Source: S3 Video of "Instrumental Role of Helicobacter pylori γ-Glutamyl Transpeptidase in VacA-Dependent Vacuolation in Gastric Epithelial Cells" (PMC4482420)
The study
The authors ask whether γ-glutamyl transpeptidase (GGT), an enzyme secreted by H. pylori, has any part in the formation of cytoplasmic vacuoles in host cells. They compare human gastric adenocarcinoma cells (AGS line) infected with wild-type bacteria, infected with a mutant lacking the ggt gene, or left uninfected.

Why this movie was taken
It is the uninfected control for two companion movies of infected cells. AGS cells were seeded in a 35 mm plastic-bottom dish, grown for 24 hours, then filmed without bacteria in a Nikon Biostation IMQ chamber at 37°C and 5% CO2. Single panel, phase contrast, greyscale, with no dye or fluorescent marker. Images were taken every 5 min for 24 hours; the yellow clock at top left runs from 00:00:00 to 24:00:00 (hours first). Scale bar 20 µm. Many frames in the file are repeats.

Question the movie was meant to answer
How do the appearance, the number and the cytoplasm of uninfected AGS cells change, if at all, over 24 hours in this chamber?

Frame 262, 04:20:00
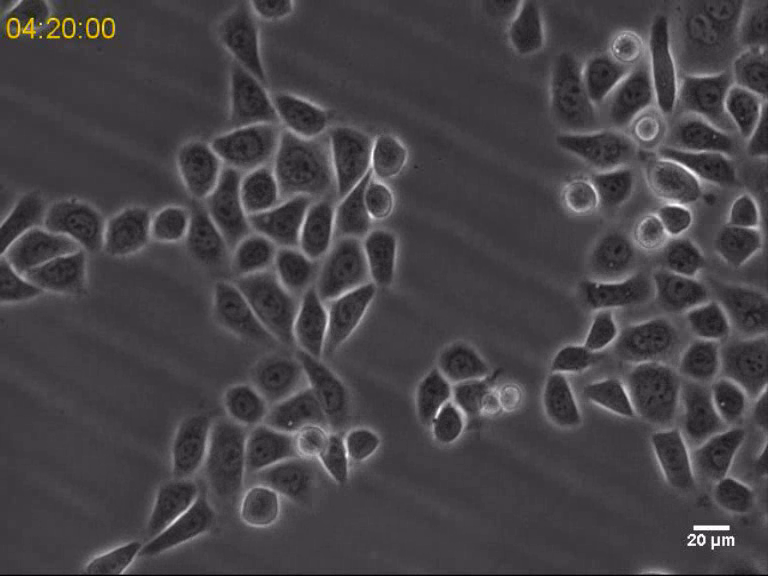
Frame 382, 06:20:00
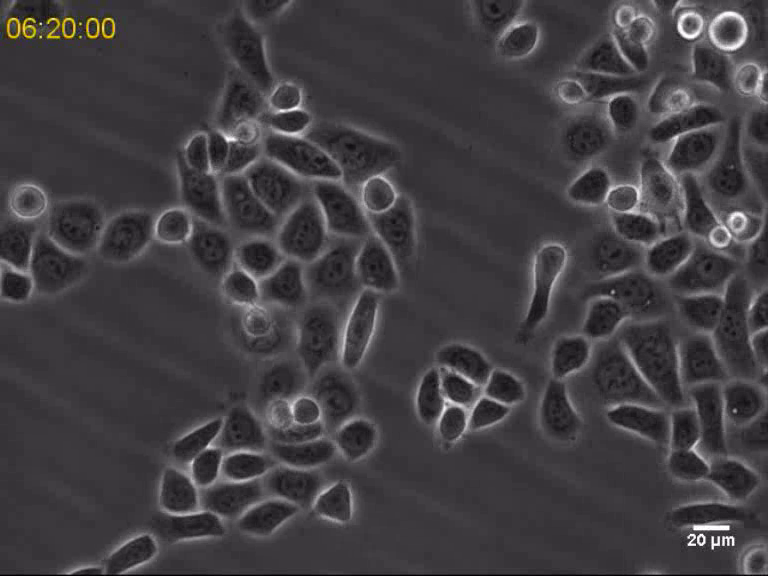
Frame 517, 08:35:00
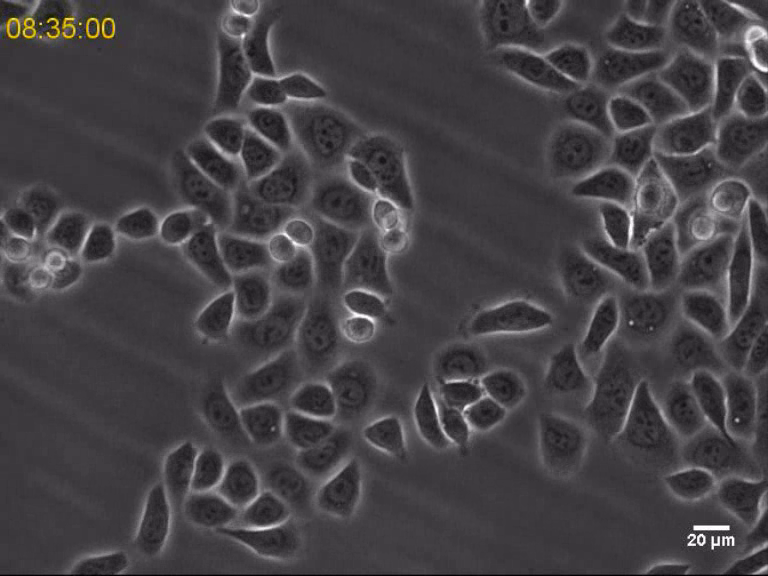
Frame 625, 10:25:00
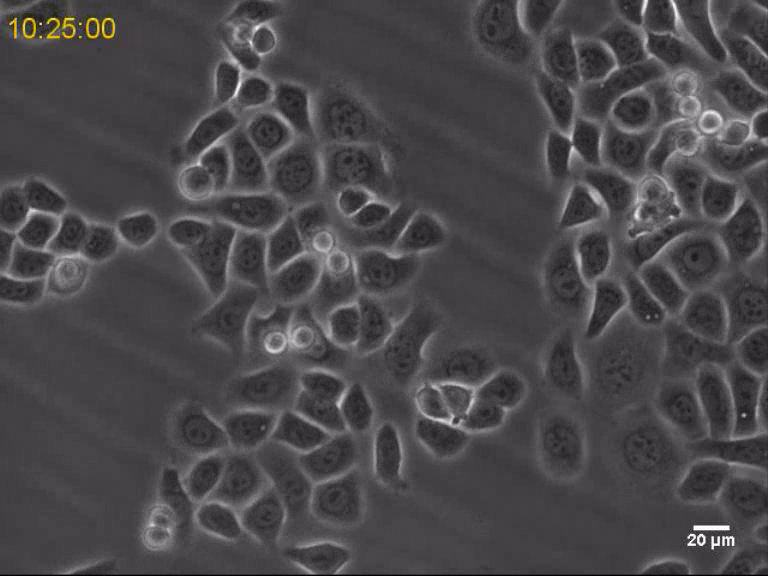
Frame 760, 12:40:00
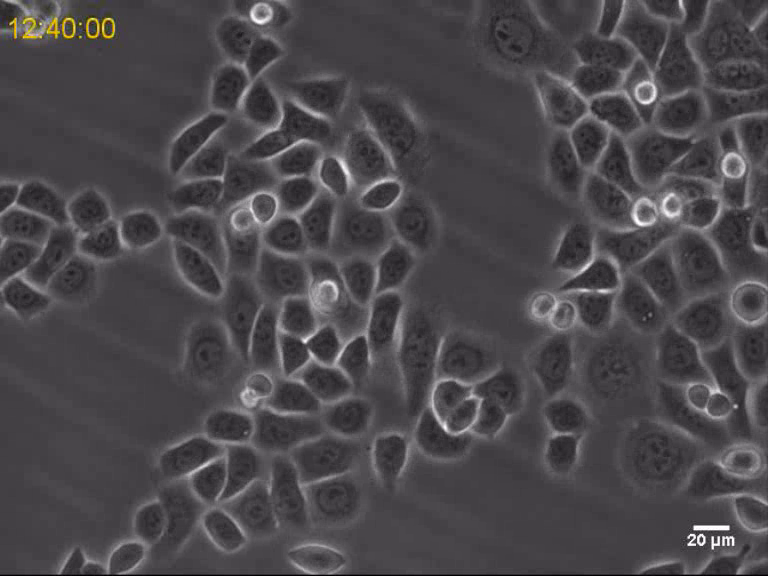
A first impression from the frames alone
Sisters of one division regain adhesion hours apart. In the frames, one sister often flattens within about half an hour while the other stays round on top of her for up to six or seven hours (02:35 to 08:30; 12:10 to 19:20). It recurs without bacteria, so it is part of baseline AGS behaviour. Inference: a division axis tilted out of the dish plane could leave one daughter without substrate, or adhesion components could be inherited unequally. The practical result is a ring that can be scored as a vacuole or a dead cell.

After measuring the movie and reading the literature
A few newborn cancer cells spread hours late
In uninfected gastric cancer cells sister cells usually flatten within an hour of each other (12 of 12 divisions read in two islands), but in four traced divisions elsewhere in the movie one sister stayed a bright ball on or in a neighbouring cell for about 4 to 13 hours, so a ring in a still picture need not be a vacuole or a dead cell.

The decisive test, whether the late sister lies above or inside its carrier, cannot be run on single-plane phase contrast, and the cause of the delay is untested.

AGS cells round up, divide, and normally both daughters flatten together. In two islands between 04:00 and 09:50, 0 of 12 divisions gave sisters that differed by hours; the largest difference was about 50 min. The first reader's statement that this happens often and in all islands is too strong. The right island and the late, crowded hours were not counted, so no overall rate is known.

Four traced divisions in the uninfected movie do show it. In A (02:35) one sister flattens by 03:10 and carries the smaller, bright sister, which spreads at 08:30. In B, which divides at 10:20 and not 12:10 as cited, the sister is flat within an hour and the ring lasts until 19:20. In C (10:10) the sister is flat in 20 min and the ring is followed to 23:50, with some risk at the image edge. In D (17:25) the delays are about 1.5 h and 4.25 h. Only in A is the carrier clearly the sister. A fifth case, in wild-type infection, lasts from about 3.4 h to 13 h with unknown fate. None was traced in the mutant movie.

These rings are cells, not vacuoles. Three of the four (A, B, D) spread within 5-15 min and so were alive. Ring B also persisted while the cell beneath it rounded and divided.

I favour a daughter stranded on a neighbour's upper surface, at about even odds. The evidence is mixed: A and B spread with no visible gap, while D and another ring stayed beside bare plastic for hours. Long automatic tracks all start after 11:45, which suggests crowding, but that detector responds to crowded junctions and A itself began early. Division tilt is not supported: projected separation is 18-23 px in A-C and about 17-25 px in ordinary pairs, a coarse test. Unequal adhesion is untestable without a label.

The main rival is mitosis-linked entosis, known in adherent cancer lines (PMC5505699); the bright halo and final spreading speak against it but do not exclude it. The source paper shows such rings in Fig 1 and all panels of S2 Fig without comment. What remains new is small: a few AGS daughters with hours-long delay and rapid late spreading, and a caution for scoring rings in still images.

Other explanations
1. Mitosis-linked entosis, alive and reversible (about 30%). For: rings arise at division, lie within a dark carrier outline, and ring B is concentric with its rounding carrier 18:05-18:20; failure to use nearby plastic fits enclosure. Against: bright halo; B lies between the two new cells after the carrier divides; A, B and D ended by spreading. Deciding test (z-sections or membrane dye) cannot be run here.
2. Division axis tilted out of the plane as main cause (about 10%). Projected centre separation at first anaphase frame, read by eye: about 20, 18, 23 px in A, B, C against about 17-25 px in eight ordinary pairs. No difference; 5-min steps and n = 3 make it weak. A's daughters do overlap 5-10 min later.
3. Unequal size or inherited adhesion (about 10%, can coexist). A's ring is clearly smaller than its sister; B's sisters look equal. No adhesion label, so untested.
4. Death or arrest: excluded for A, B and D, which spread; open for C, for the S1 ring and for rings present at 24:00.
5. Vacuole: excluded for A-D and the S1 case, traced to cytokinesis; not tested for other rings.
6. Repeated-frame or focus artefact: excluded by removing repeats; neighbours are in focus.

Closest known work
Nearest, opened: PMC5505699, Mitosis can drive cell cannibalism through entosis. During or just after mitosis one or both daughters enter an adherent neighbour or one enters the other; also in unperturbed MCF7 and HCT116. Same: round daughter held by a flat cell for hours. Different: internalisation is shown there in 3D; here location is unknown and three traced rings spread. Left as new: only the AGS cases and their hours-long delay followed by rapid spreading.

Opened: PMC4949487: unequal adhesion under the two daughters and spindle tilt of about 5-10 degrees in HeLa. The passages read report no hours-long spreading delay.

Abstracts only: PMC10104879, mitotic integrins weaken matrix and strengthen cell-cell adhesion; PMC7563411, entotic cells can stay viable and leave after a long time, close to the endings seen here; PMC5702049, sisters separate in organoids.

Eight searches found no report of this in AGS cells.

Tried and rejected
Early detector runs were incomplete, replaced in a check. Template tracking lost ring A when the pair jumped; checked by eye at 5-min steps. Automatic durations were not used as a rate, because of fragments and crowded junctions. Tracks 564, 740 and 836 had unclear sister origins and 598 an apparent merging of daughters; not counted. The free-substrate idea was tested by viewing surroundings and came out mixed. Tilt by projected separation showed no difference. S1 tracks 63 and 98 could not be traced to a resolved sister pair.

